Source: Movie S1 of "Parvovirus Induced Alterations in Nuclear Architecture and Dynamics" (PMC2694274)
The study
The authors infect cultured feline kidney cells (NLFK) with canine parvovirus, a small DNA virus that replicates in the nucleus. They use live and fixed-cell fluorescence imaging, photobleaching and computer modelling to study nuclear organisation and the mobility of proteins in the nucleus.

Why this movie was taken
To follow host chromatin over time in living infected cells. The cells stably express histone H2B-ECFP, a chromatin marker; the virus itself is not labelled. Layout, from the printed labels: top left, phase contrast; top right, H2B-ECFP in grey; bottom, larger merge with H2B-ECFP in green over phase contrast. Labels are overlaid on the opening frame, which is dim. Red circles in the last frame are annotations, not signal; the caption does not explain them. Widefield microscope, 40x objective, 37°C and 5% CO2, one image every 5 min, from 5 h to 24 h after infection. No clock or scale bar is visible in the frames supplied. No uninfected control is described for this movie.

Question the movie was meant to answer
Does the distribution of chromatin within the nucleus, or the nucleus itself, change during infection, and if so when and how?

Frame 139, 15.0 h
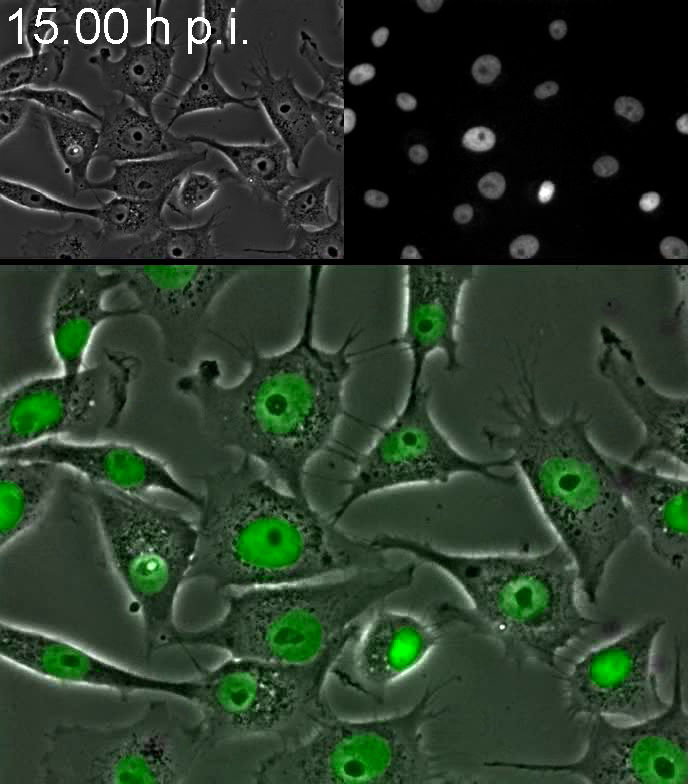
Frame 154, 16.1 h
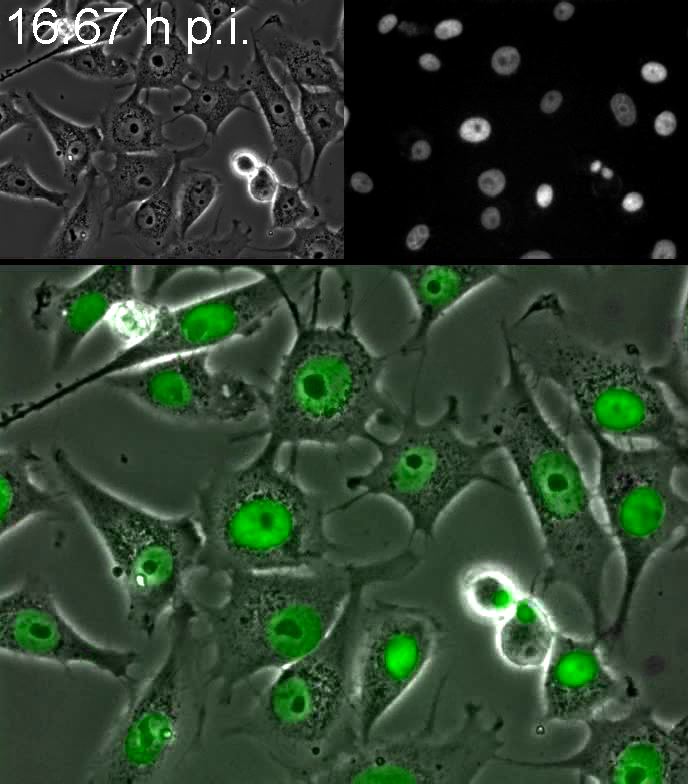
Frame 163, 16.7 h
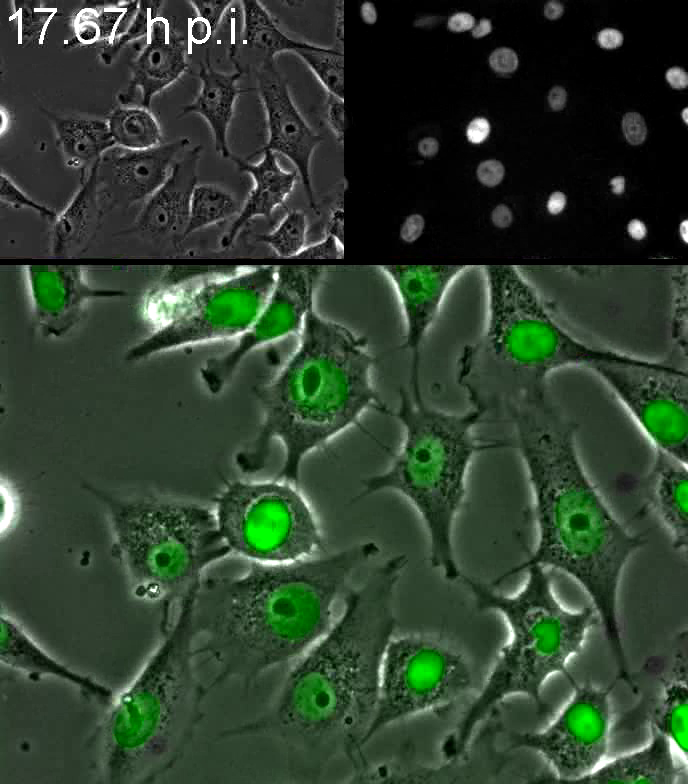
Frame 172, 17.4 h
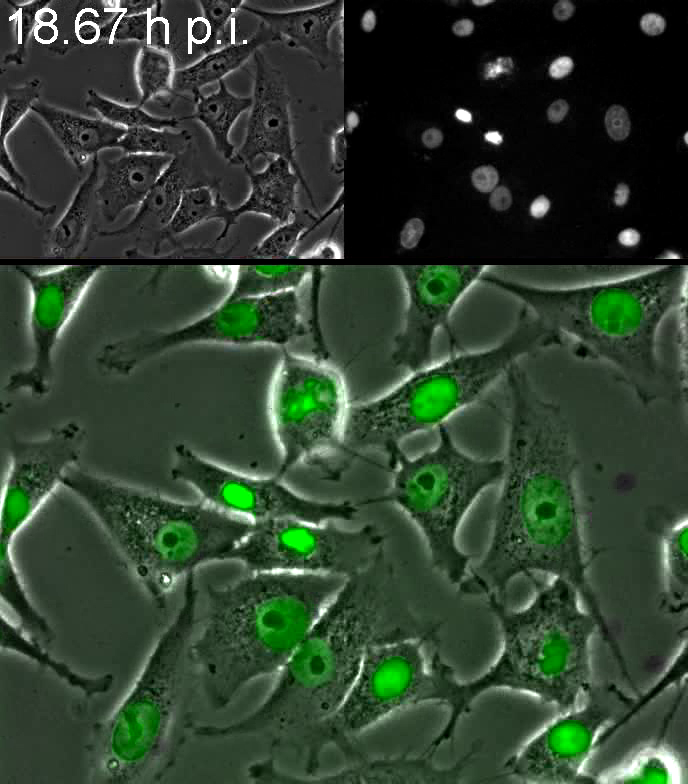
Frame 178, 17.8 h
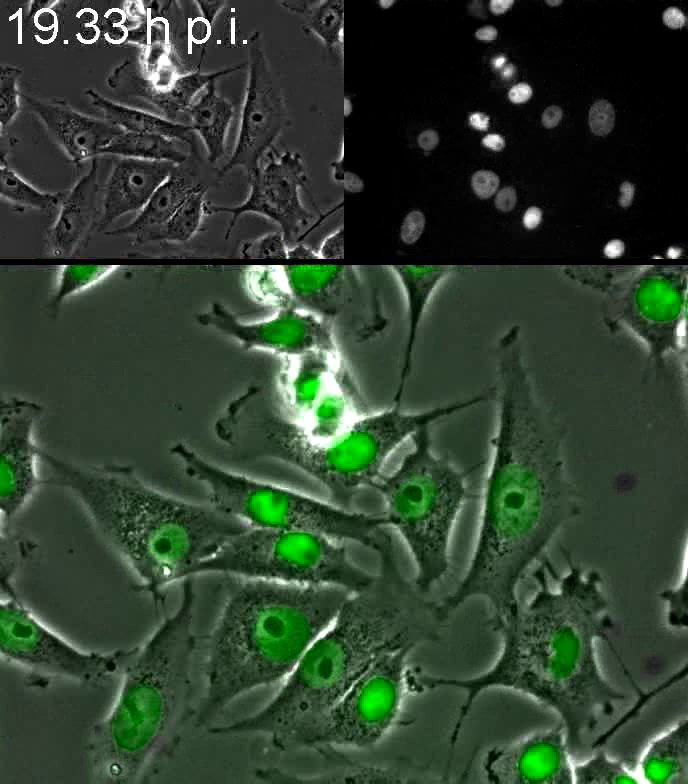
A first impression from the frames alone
Enlarged, distorted chromatin-poor hole in a mother precedes clumpy mitosis, a tethered division and death of both daughters. Followed as one lineage, separately noted events form a sequence. At printed 15 h the nucleus has a round hole. By about 16.3 h the hole is wider and ragged, and by 17.7-18 h a sharp oval within uneven chromatin. The cell still enters mitosis with irregular chromatin clumps at 18.67 h, aligns and separates chromosomes by 19.33 h, and leaves two unequal nuclei joined by a thread. Both collapse at 23.0 h. Inference: a DNA-poor compartment (viral, or a stressed or merging nucleolus) may not stop mitosis, but the cell may enter it with damaged, entangled or incompletely replicated DNA and pay in the daughters. That would be a different route to cell death from the S/G2 arrest usually described for parvovirus. A phase-dark body filled the hole at one stage, so a nucleolus remains the default. This is one lineage and the order does not prove cause.

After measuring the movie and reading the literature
One division leaves bridged sisters that die together
In a virus-infected culture, 1 of 6 followed divisions left two daughter nuclei joined by a thin chromatin thread for at least 2.7 hours before both died within the same 20-minute step; the dark "hole" seen earlier in the mother was its nucleolus, and whether the virus caused any of this is untested.

First, what cannot be tested: there is no viral, damage or nucleolar marker and no mock movie, so infection of this cell and the cause of its fate are open. The full sequence occurs in 1 of 6 divisions followed.

Parvoviruses are usually described as holding infected cells before mitosis. The first reader followed one cell from an enlarged nuclear hole through a clumpy division to the death of both daughters. The lineage is real, but the hole is not the point. Separate panels show a phase-dark body present since 7 h, so a nucleolus. It swells modestly at 15.7-17 h, partly in softer images, and becomes oval. While it looks sharpest, H2B signal within it rises from about 0.7 to 1.0 of the nuclear median. The merge misleads because phase darkness blackens the green. The paper shows nucleolar holes in infected and control nuclei.

Chromatin texture rises at 16.67 h and stays high for six images until prometaphase. None of 5 other mothers was coarse for more than one image, though some were too bright to judge well. However, 4 of 27 tracks show equally long coarse runs with no division seen, two matching nuclei the authors circled as changed. So the mother may have been an infected cell entering mitosis, but a slow prophase is not excluded.

The division leaves a chromatin thread, seen in the H2B panel in 12 of 12 images from 20.0 to 23.67 h. Five other sister pairs lack it: excess 0.2-2.5 in 18 images with gaps of at least 12 px, 4.4 in one more, against 7.2-17.5 here at gaps of 6-12.5 px. Blur inflates very small gaps, and gap-matched controls are few. The tethered daughters show less phase contrast for a nucleolus than other sisters, but their H2B minima overlap, so loss of the nucleolus is not proved. Between 22.67 and 23.0 h both nuclei shrink with total H2B conserved, and both cytoplasms clear. A shared cause or shared cytoplasm is inference. At least one daughter survived to the end in 4 of the 5 other divisions.

The paper reports only enlarged interchromosomal space. The nearest paper opened, on minute virus of mice, describes an essentially complete mitotic block. Bridges followed by death are known under replication stress without virus (abstracts). What is left as new is a single bridged division in a parvovirus-infected dish. The test is an NS1 reporter with mock H2B cells and a damage marker, scoring bridges and daughter fates over many divisions.

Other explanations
(1) Viral compartment in the hole: 0.04. Against: dark body present from 7 h, H2B ratio rises to 1.0; NS1 and viral DNA fill the nucleus around the nucleolus (Fig 1A, S3). 
(2) Infected cell with early chromatin reorganisation entering mitosis: 0.45. For: coarse chromatin from 16.67 h matches the paper's 16-24 h window; the sustained runs in two other tracks match circled nuclei; circled nucleus id 2 shows the same slow filling of the nucleolar hole (0.78 to 1.2). Against: no viral marker; prophase also coarsens chromatin. 
(3) Uninfected cell with slow prophase and a spontaneous or light-induced error: 0.35. For: MOI 1-2 leaves about 14-37% of cells without virus (Poisson inference), no mock movie, repeated blue light. Against: 5 other divisions in the same light show no thread. 
(4) Sisters die of infection or shared cytoplasm, not of the bridge: 0.4. For: the end looks like lysis with total H2B conserved; another cell is dying in this movie. Not excluded. 
(5) Compression or blur between close nuclei: 0.05. For: gaps of 4 px or less give false excess. Against: 9.6-12.2 at 10-12.5 px gaps; moves with the nuclei. 
(6) Phase-dark midbody only: 0.08. Against: signal is in the H2B panel. 
Items 2-4 overlap.

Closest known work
PMC3887112 (opened), the nearest: minute virus of mice depletes cyclin B1 and infected cells show no phospho-H3, an essentially complete mitotic block. Same family and cell-cycle question; different virus, and it reports no dividing infected cells. LEFT AS NEW: one division with a lasting chromatin bridge and joint sister death in a canine-parvovirus-infected dish, infection of that cell unproved. 
PMC9773396 (opened): canine parvovirus, G2/M checkpoint, early mitotic and apoptotic events, perinucleolar chromatin; no bridges or daughters in the passages returned. 
PMC9020740 (opened): CPV NS2, chromatin and DNA damage response; cites pre-mitotic arrest. 
PMC7549965 (abstract only): CPV G1/S arrest. 
PMC5520019, PMC12217976 (abstracts only): replication stress gives chromatin bridges, failed cytokinesis and death, without virus. 
Searches for parvovirus with bridges, mitotic defects or daughter death gave no direct match; titles and abstracts only.

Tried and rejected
Green-minus-red from the merge: rejected, colour is blocky and mixed with phase. 
Hole as a depleted chromatin compartment: rejected. 
Hole as a predictor of bad division: not supported; mothers D (fraction 0.09-0.15 before mitosis) and E (0.066-0.096) had holes and gave unbridged daughters. 
My first nucleolus comparison (dark-pixel count) was withdrawn: it used one well-identified sister, the threshold cannot be met in dark nuclei, and another recent daughter also scored near zero. Replaced by a check. 
Coarse chromatin as a mark of abnormal prophase alone: weakened, as 4 of 27 tracks show equally long runs without a division being seen. 
Nucleus id 2 in frames 190-196 and 208-217: size and ratios unusable, two nuclei merge. 
Automatic tracks break at mitosis; sisters were linked by eye. Bright nuclei saturate near 252-255.

